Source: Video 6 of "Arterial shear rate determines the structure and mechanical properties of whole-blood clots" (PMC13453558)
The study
The authors perfuse human whole blood from healthy donors through a microfluidic channel (500 µm wide, 70 µm high) over a glass patch coated with collagen I and tissue factor. The blood is citrated and recalcified just before perfusion, at room temperature. They film clotting at wall shear rates of 300, 1000 or 3500 per second and later measure local clot stiffness.

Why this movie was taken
It shows red blood cells alongside platelets and fibrin at the highest shear rate, 3500 per second, chosen to represent pathologic arterial flow. Three panels show the same field: left, platelets (magenta, DiOC6, not strictly platelet-specific); middle, fibrin (green, from Alexa Fluor 647-labelled fibrinogen added to the blood); right, brightfield, used to see red blood cells. Images are maximum projections of confocal z-stacks (70 µm deep, 2 µm steps), with stacks taken every 16 s according to the methods. The movie covers 10 min; no clock is printed. Scale bars 200 µm.

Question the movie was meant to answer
When and where do platelets, fibrin and red blood cells accumulate under this flow, and how are the three arranged relative to one another over time?

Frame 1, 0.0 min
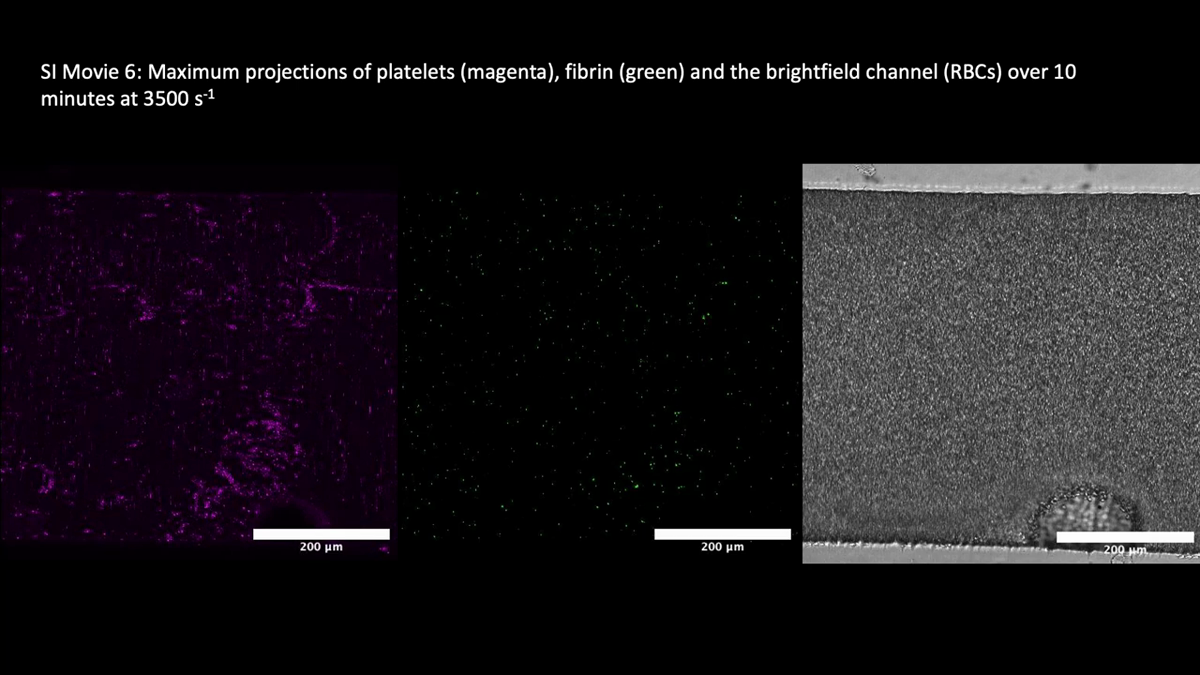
Human blood is starting to meet an artificial wound: collagen I captures platelets, while tissue factor binds factor VIIa and starts the reactions that make thrombin. Recalcification has returned the calcium those reactions need. From other work, at 3500 per second platelets can stop only if GPIb first catches von Willebrand factor stretched on the collagen; GPVI and integrins then hold and activate them. Activated platelets recruit more platelets and expose the phosphatidylserine on which thrombin is amplified, and thrombin cuts fibrinogen into fibrin. Fast flow delivers platelets but also washes thrombin and fibrin monomer away, so the experiment asks where fibrin can form and whether red cells become trapped.

Here the system is at the adhesion stage. DiOC6-stained cells, presumably mostly platelets, already sit as scattered specks and small clusters, so capture began before or during this first stack. They are densest beside a rounded body at one side wall, probably an air bubble, which may divert flow locally. Fibrin has not visibly polymerised: the fibrinogen label shows only isolated puncta, some perhaps detector noise, and no fibres. Red cells fill the channel as an even, fine-grained suspension, with no sign yet of trapped cells or of clear areas where a thrombus has displaced them.

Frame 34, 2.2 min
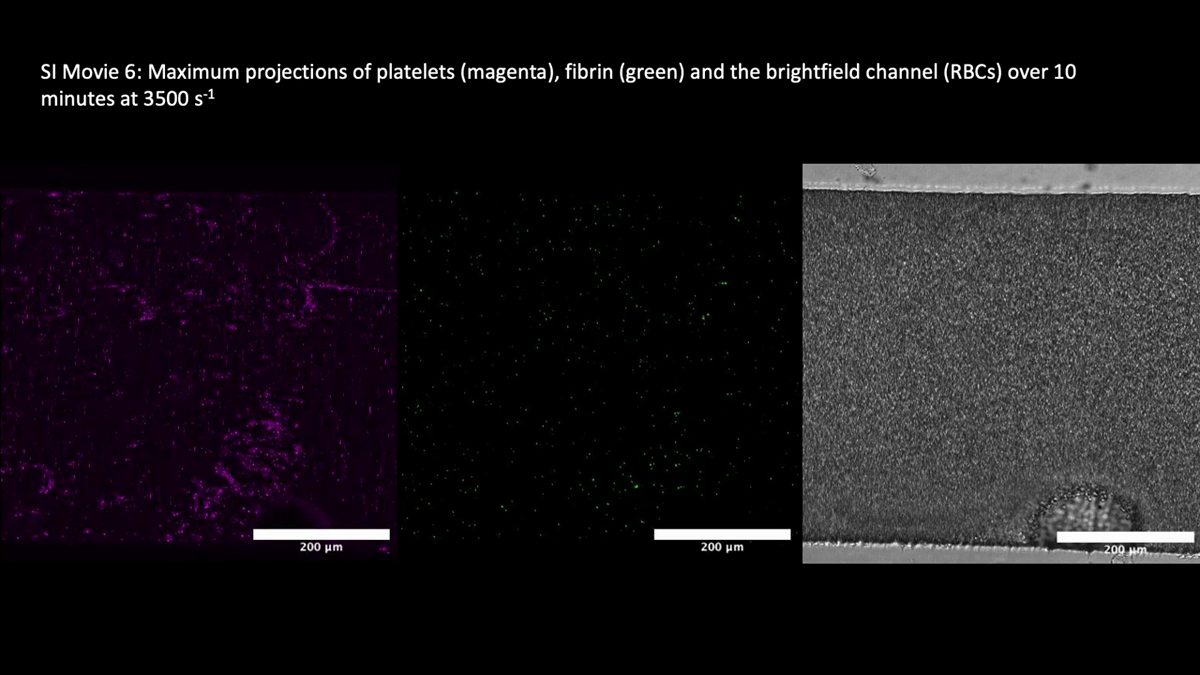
Nothing in the system visibly changes, and this stretch probably contains no new biological time. The fine pattern of red cells repeats speck for speck. At 3500 per second in a 70 µm channel, blood should average about 40 mm/s and cross this field in roughly 15 ms, so flowing red cells could not recreate the same arrangement minutes later. The movie is most likely holding its first image; a complete flow stop is possible but less likely, since stalled red cells would be expected to settle and shift.

The platelets keep the same clusters, including the dense group beside the presumed bubble, and the fibrinogen label keeps the same puncta without fibres. This therefore cannot be read as a two-minute lag before fibrin forms, or as stalled platelet recruitment. If the image is held, times worked out from frame number do not give true perfusion time, and later onset times need the same caution.

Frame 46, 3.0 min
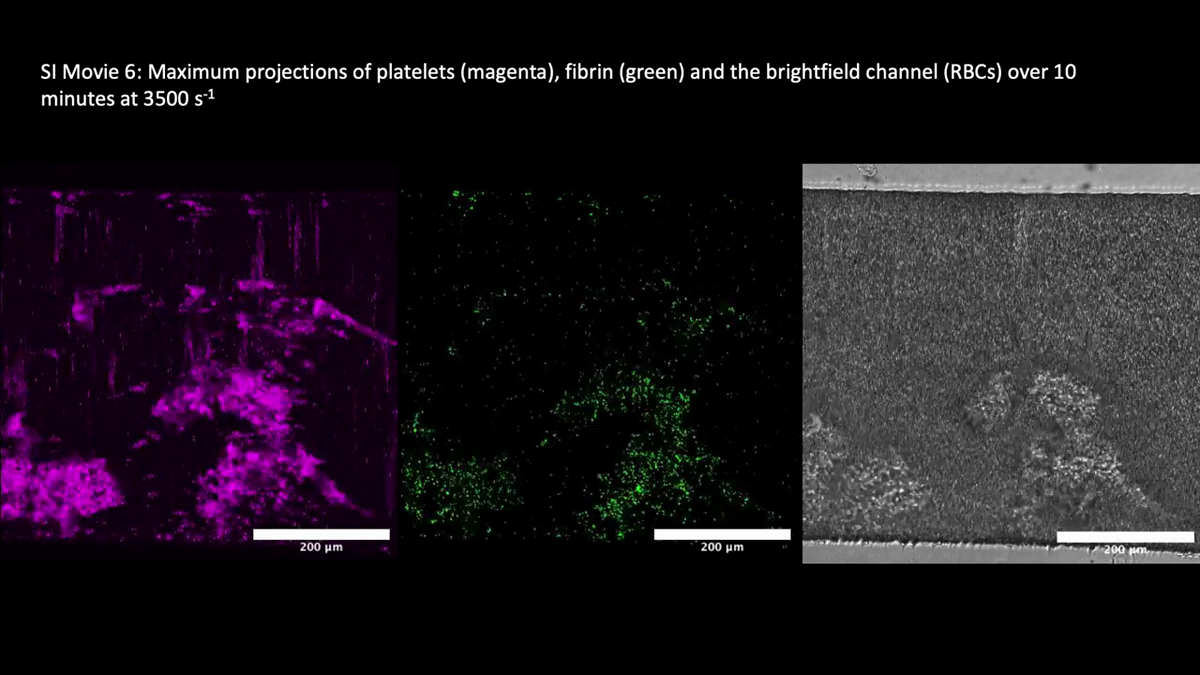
The platelets have moved from scattered adhesion to aggregation, with fibrinogen signal building on the aggregates. The cluster beside the presumed bubble thickens and gains fibrinogen label in essentially the same update that removes the bubble, so the movie cannot say which came first. The cluster outlasts the bubble and then grows, so it is anchored to the surface. Dense masses next fill in there and beside the same side wall, where only a small cluster sat. Local recruitment through ADP, thromboxane and von Willebrand factor probably drives this, though an embolus from upstream could add to it.

Fibrinogen label follows the platelet masses but stays punctate, without resolvable fibres. It may be early fibrin made on procoagulant platelets sheltered from washout, or fibrinogen held by activated αIIbβ3. In brightfield the same masses are coarse and bright, either trapped red cells or platelets displacing them; elsewhere the suspension stays even.

The abrupt updates support held images, so growth rates cannot be measured. Platelet streaks across the channel are probably moving cells smeared by scanning.

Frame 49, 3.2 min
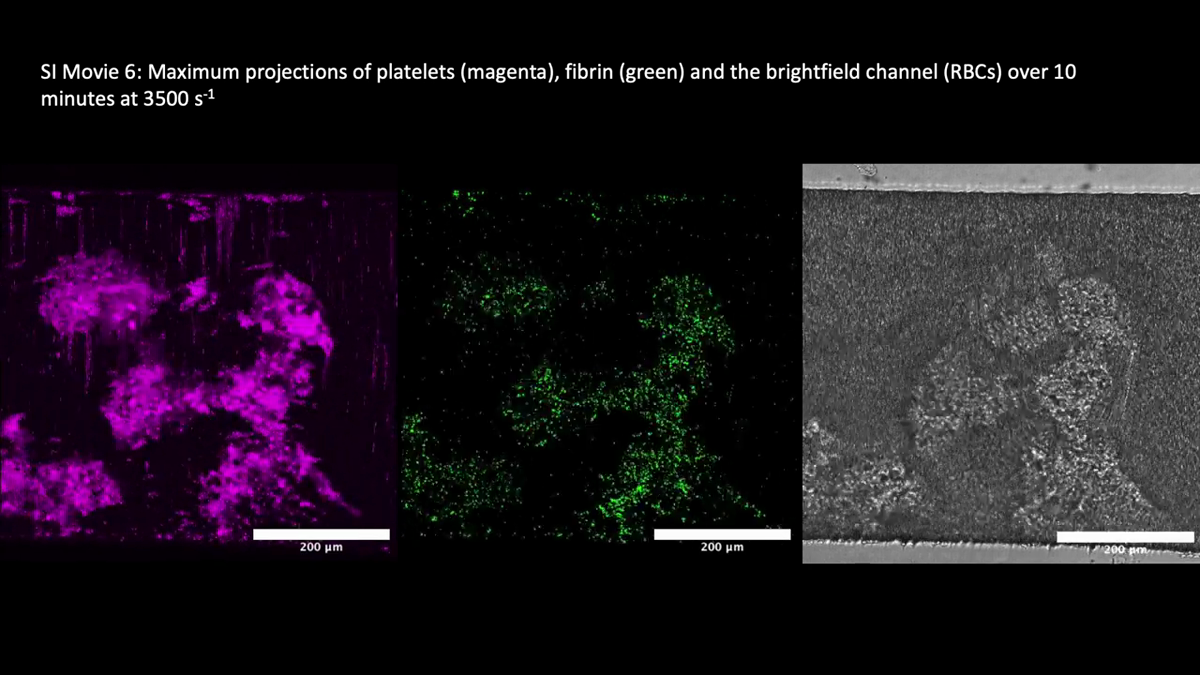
The thrombus is spreading from the side wall into the channel. The two wall-side masses keep their outlines, so they are holding against the flow, while new platelet masses link to one of them in a branching band and a separate mass forms nearer the opposite wall. The separate mass is more than 150 µm across when first seen, which seems too fast for single-platelet capture alone, so aggregates from upstream probably lodge here too. It is blurred and streaked, perhaps still moving or loosely held.

Fibrinogen label appears over each new mass, densest on the linked ones and sparser on the separate one, still without resolvable fibres. Label therefore keeps tracking platelets, whether as fibrin or integrin-bound fibrinogen.

Brightfield shows coarse texture over the linked masses but not over the separate one, and one coarse patch has few platelets. All three panels change together here, so the separate mass probably lacks texture because it was still moving while scanned; the platelet-poor patch may be trapped red cells. Between masses the suspension stays even, so blood probably flows through narrowing lanes, where local shear may rise.

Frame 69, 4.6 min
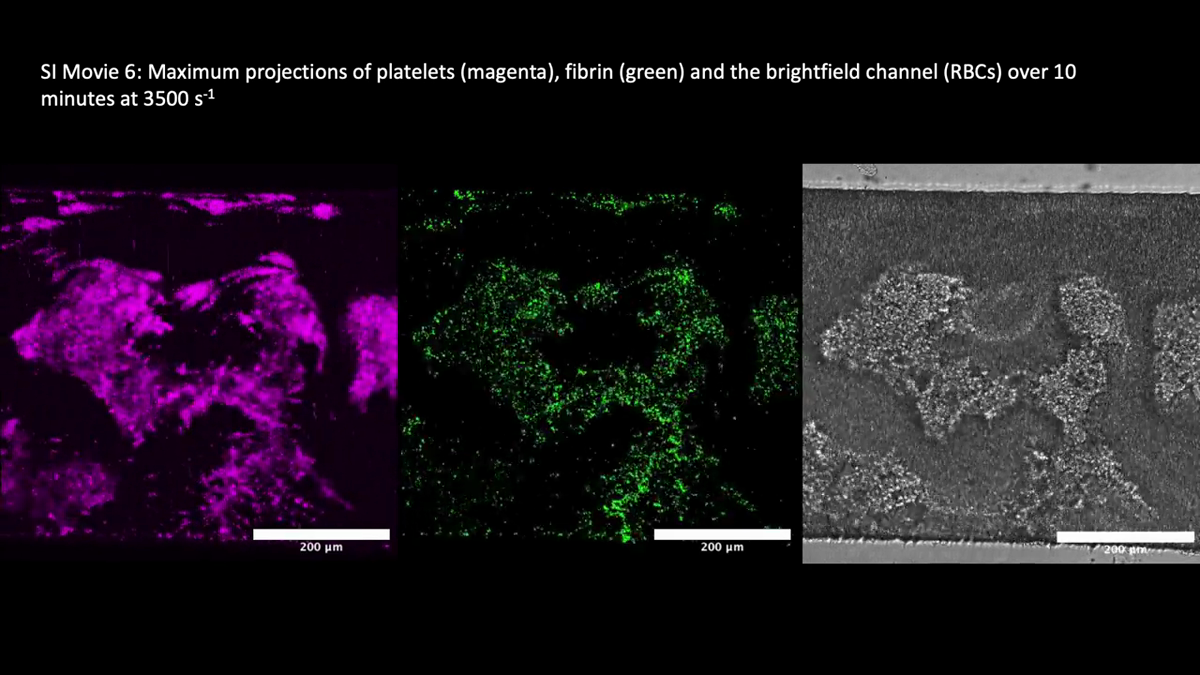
The separate mass near the opposite wall has become firmly held: it sharpens and fuses with the branching band in one abrupt step, making a horseshoe of platelets around an open pocket. Growth then slows to small additions, except that another large mass arrives farther along the channel, already about 145 µm across the channel and at least 80 µm along it when first seen, cut off by the edge of the field; that favours a lodged aggregate over single-platelet capture. Thin platelet strands lengthen near the opposite wall and along the horseshoe's outer edge, probably drawn out along the flow, perhaps on von Willebrand factor.

Brightfield now shows coarse texture over the fused mass, so its earlier absence probably reflected loose attachment. Grains inside the coarse masses now partly repeat from one stack to the next, so their contents are held in place, whereas the lanes rearrange completely. The platelet-poor coarse patch has given way to the even red-cell suspension inside the pocket, where faint curved streaks suggest red cells circulating in shelter.

Fibrinogen label covers the new masses but remains punctate. On the older wall-side mass, platelet and fibrinogen signals fade while coarse texture persists, so bleaching or partial platelet loss is possible; near the base of the branching band, label stays strong as platelet signal dims, which fits retained fibrin.

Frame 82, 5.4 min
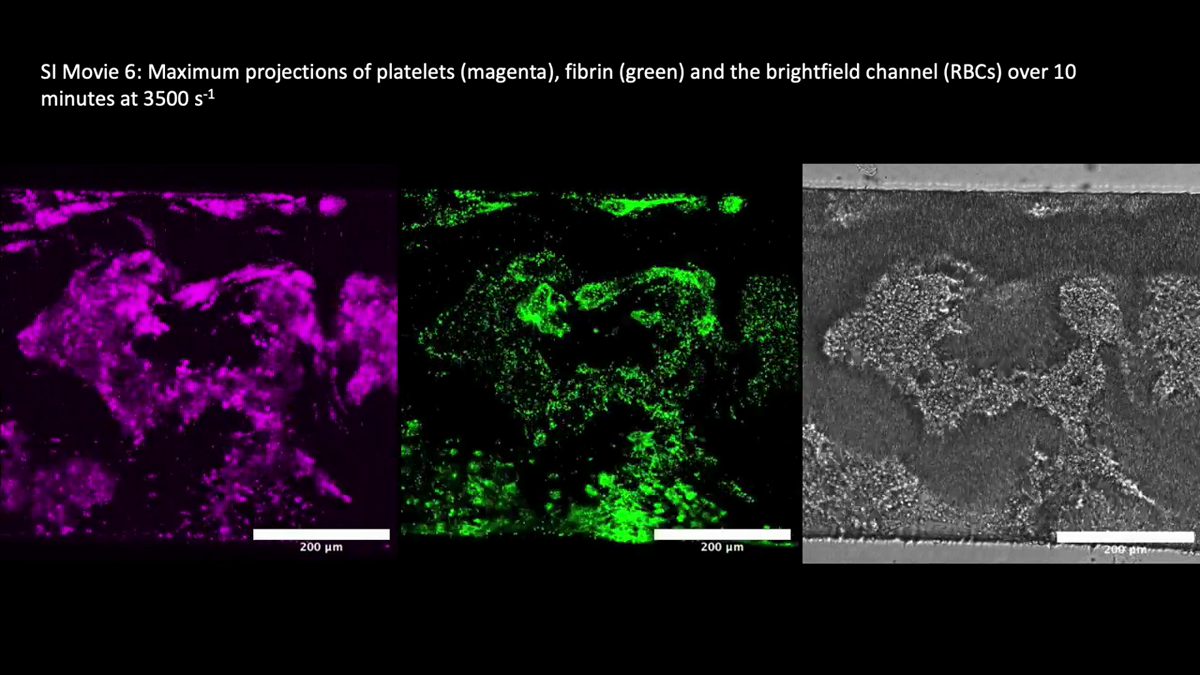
The clot has entered a fibrin burst: over two successive stacks, fibrinogen label goes from puncta to dense, continuous sheets and rims. Puncta across most of the horseshoe do not brighten, so this is not a display change. Integrin-bound fibrinogen should track platelets everywhere, so the patchiness favours polymerised fibrin; a related collagen and tissue-factor assay also calls this label fibrin only above the level of fibrinogen binding (PMC7368055).

Fibrin rises first along the side wall at the base of the branching band, at the corner of the sheltered pocket and on the strands at the opposite wall. It then surges through the older wall-side masses, around rounded platelet clumps and along the horseshoe's crest. The platelet-dense mass farther along the channel stays punctate. Label thus no longer simply follows platelets; clot age and shelter near the walls probably matter, because thrombin amplified on procoagulant platelets escapes washout there. Strong fibrin where platelet signal had faded argues against wholesale clot loss.

Platelets mostly hold position while the gap to the farther mass narrows. Coarse brightfield texture appears at the opposite wall. The pocket's curved streaks vanish, but its red cells are still smeared by motion like those in the open lanes, so blood is still moving there.

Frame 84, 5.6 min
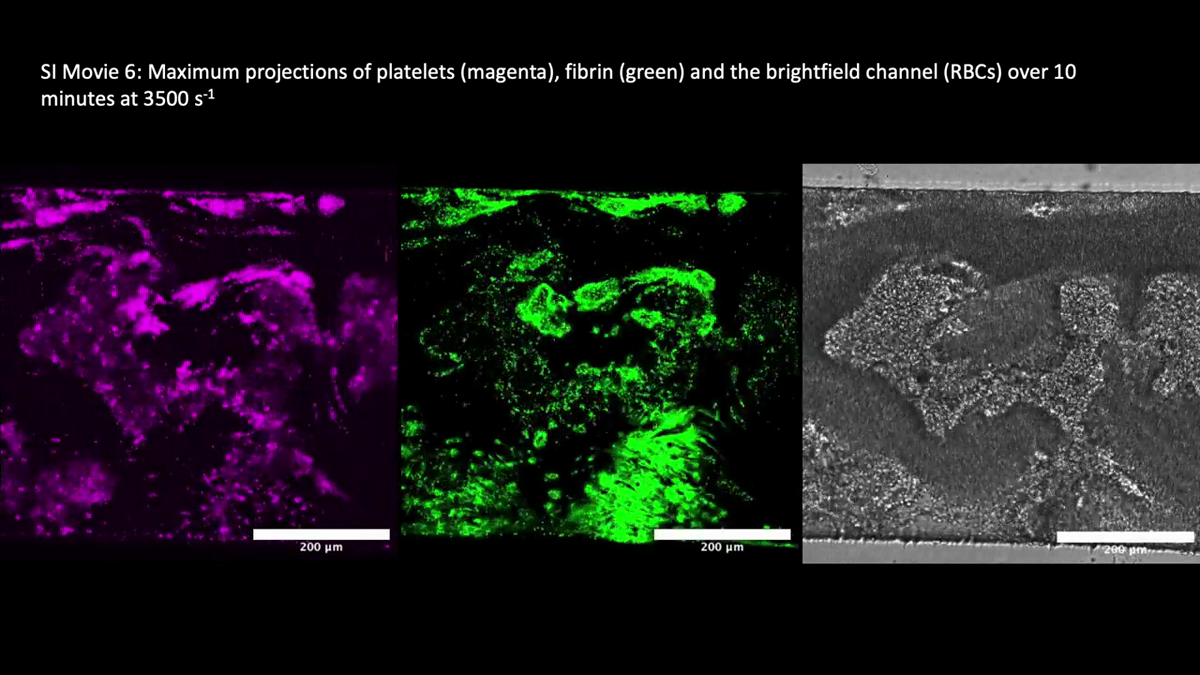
The fibrin burst is turning into bulk clotting at the base of the branching band. The older mass there fills with near-continuous fibrin, which advances into the channel in one step and ends in oblique streaks around dark slits. Thrombin probably now outpaces washout there, while flow draws the fibrin out; the slits may be cells or lanes of plasma. Platelet signal is sparse here, so fibrin is growing beyond dense platelet cover, weakening the simple idea that label is integrin-bound fibrinogen.

Fibrin also thickens at the pocket corner, along the crest and on the opposite wall, and starts on the pocket's inner lower edge. Platelets stay bright at most of these sites but dim across the rest of the horseshoe and the farther mass, where fibrinogen puncta also thin. Local platelet loss, dye loss or light scattering could explain this. Coarse brightfield outlines persist, so those masses have not simply washed away; whether they contain trapped red cells remains unclear.

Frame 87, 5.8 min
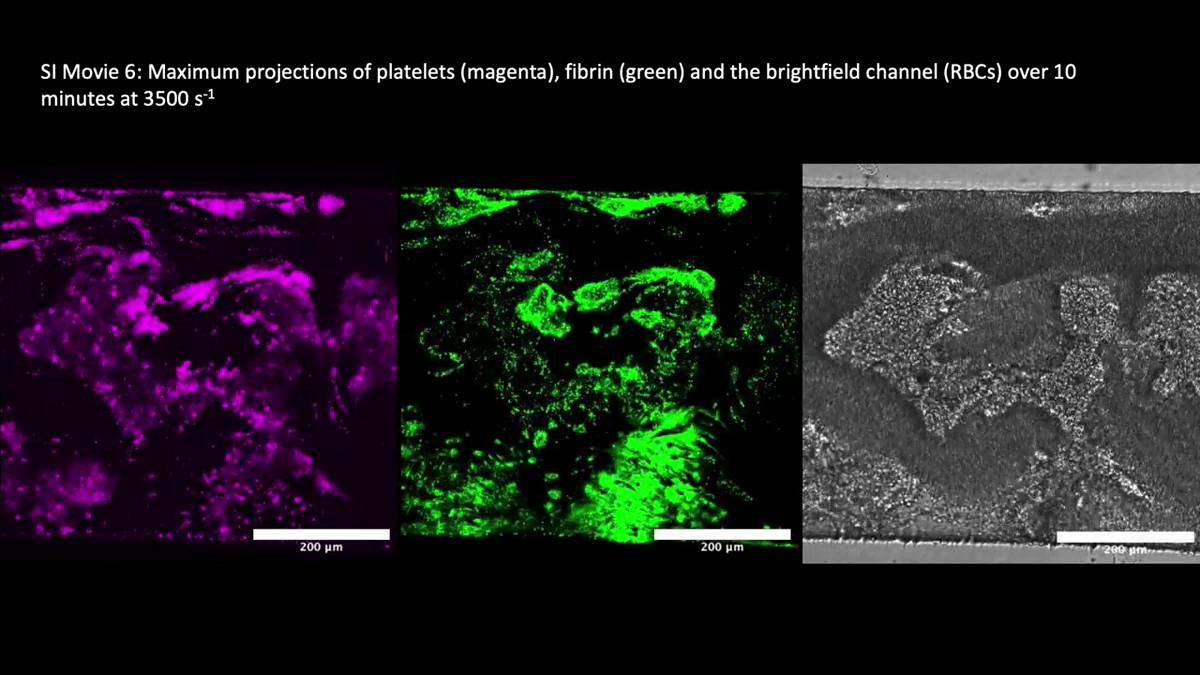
The clot shows no visible change: platelet masses, fibrin sheets and the fibrin front at the base of the branching band all keep the same outlines. The red-cell texture also repeats in the open lanes, where flowing cells should rearrange within milliseconds. This is therefore most likely the same stack held on screen, and it cannot be read as fibrin growth stalling or as the clot resisting flow for longer.

The unchanged arrangement still shows that fibrin and platelets are only partly matched. Fibrin is densest in the platelet-sparse older wall-side mass and around compact platelet clumps by the pocket, while the broad platelet masses elsewhere carry mainly puncta. That fits thrombin building up in sheltered or older parts of the clot, though uneven light penetration could exaggerate the contrast.

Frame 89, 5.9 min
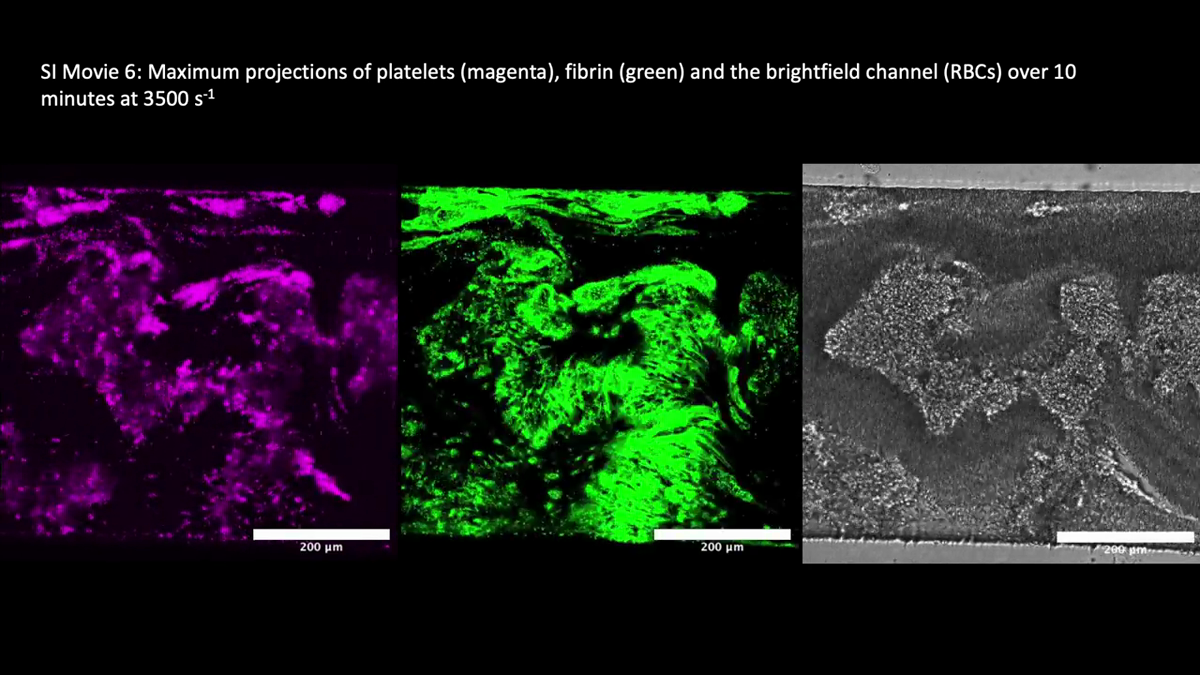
Fibrin now infiltrates the platelet scaffold itself. In one step, the horseshoe's limb joining the branching band and its limb facing the farther mass go from puncta to dense, streaked fibrin, while their brightfield outlines and the platelet pattern barely change. The clot is therefore filling in more than enlarging, probably because thrombin has passed the threshold for polymerisation inside these masses. Strong label here now makes poor light penetration an unlikely reason for the earlier puncta; fibrin was simply later in these younger masses.

The sheltered pocket narrows as fibrin lines it, but its middle stays almost fibrin-free and keeps an even red-cell suspension. Those cells are smeared by motion much like cells in the open lanes, so blood is still exchanging there and probably dilutes thrombin. Fibrin streaks fan outward from the pocket's edge, perhaps laid down by plasma seeping through the porous platelet mass. Along the opposite wall, fibrin extends as strands aligned with the channel, and the farther mass gains a rim, still lagging.

A compact platelet streak also appears off the fibrin front, matching a bright brightfield strand. The coarse texture precedes this fibrin, so fibrin did not create it; whether red cells are trapped remains open.

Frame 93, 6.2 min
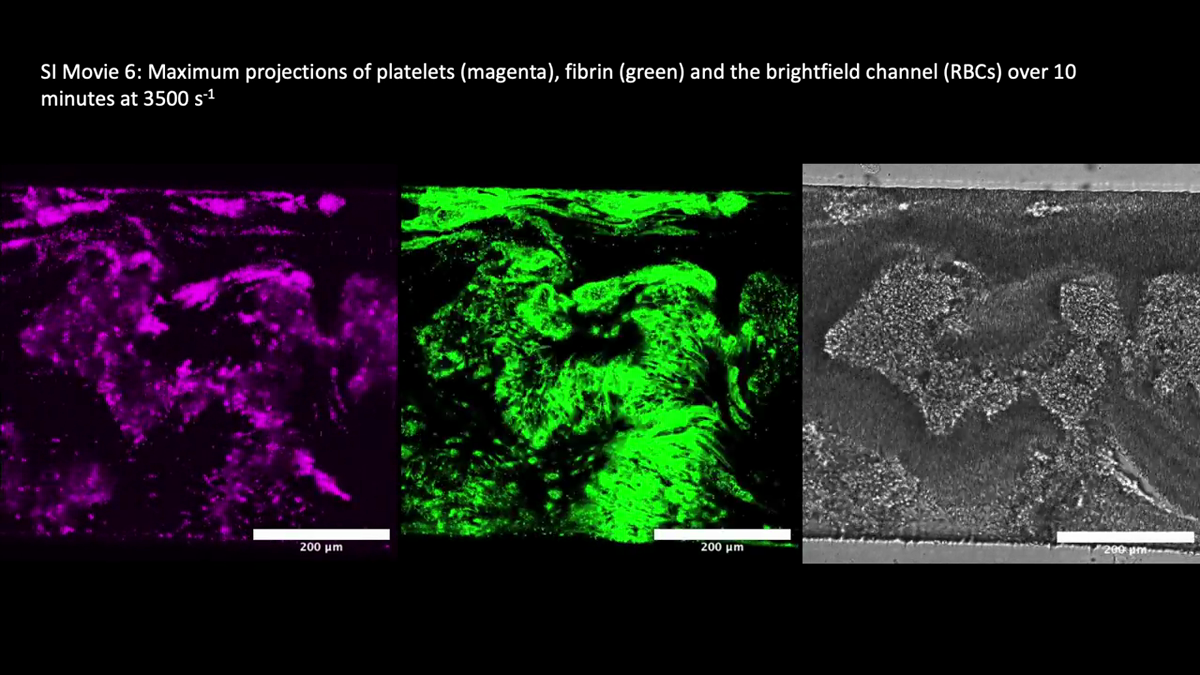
The clot shows no visible change: platelet clumps, fibrin streaks and coarse brightfield masses all keep the same outlines. The red-cell texture repeats in the open lanes too, so this is most likely the same stack still on screen. It therefore does not show that fibrin formation has paused or that the clot has withstood more flow.

The held image still shows how the three components are arranged. Fibrin is densest in the horseshoe's inner limbs, along the opposite wall and at the base of the branching band, while the horseshoe's blunt outer end has abundant platelets and coarse texture but mainly punctate label. Platelet accumulation is thus not enough for dense fibrin; probably thrombin is still diluted more at that exposed edge.

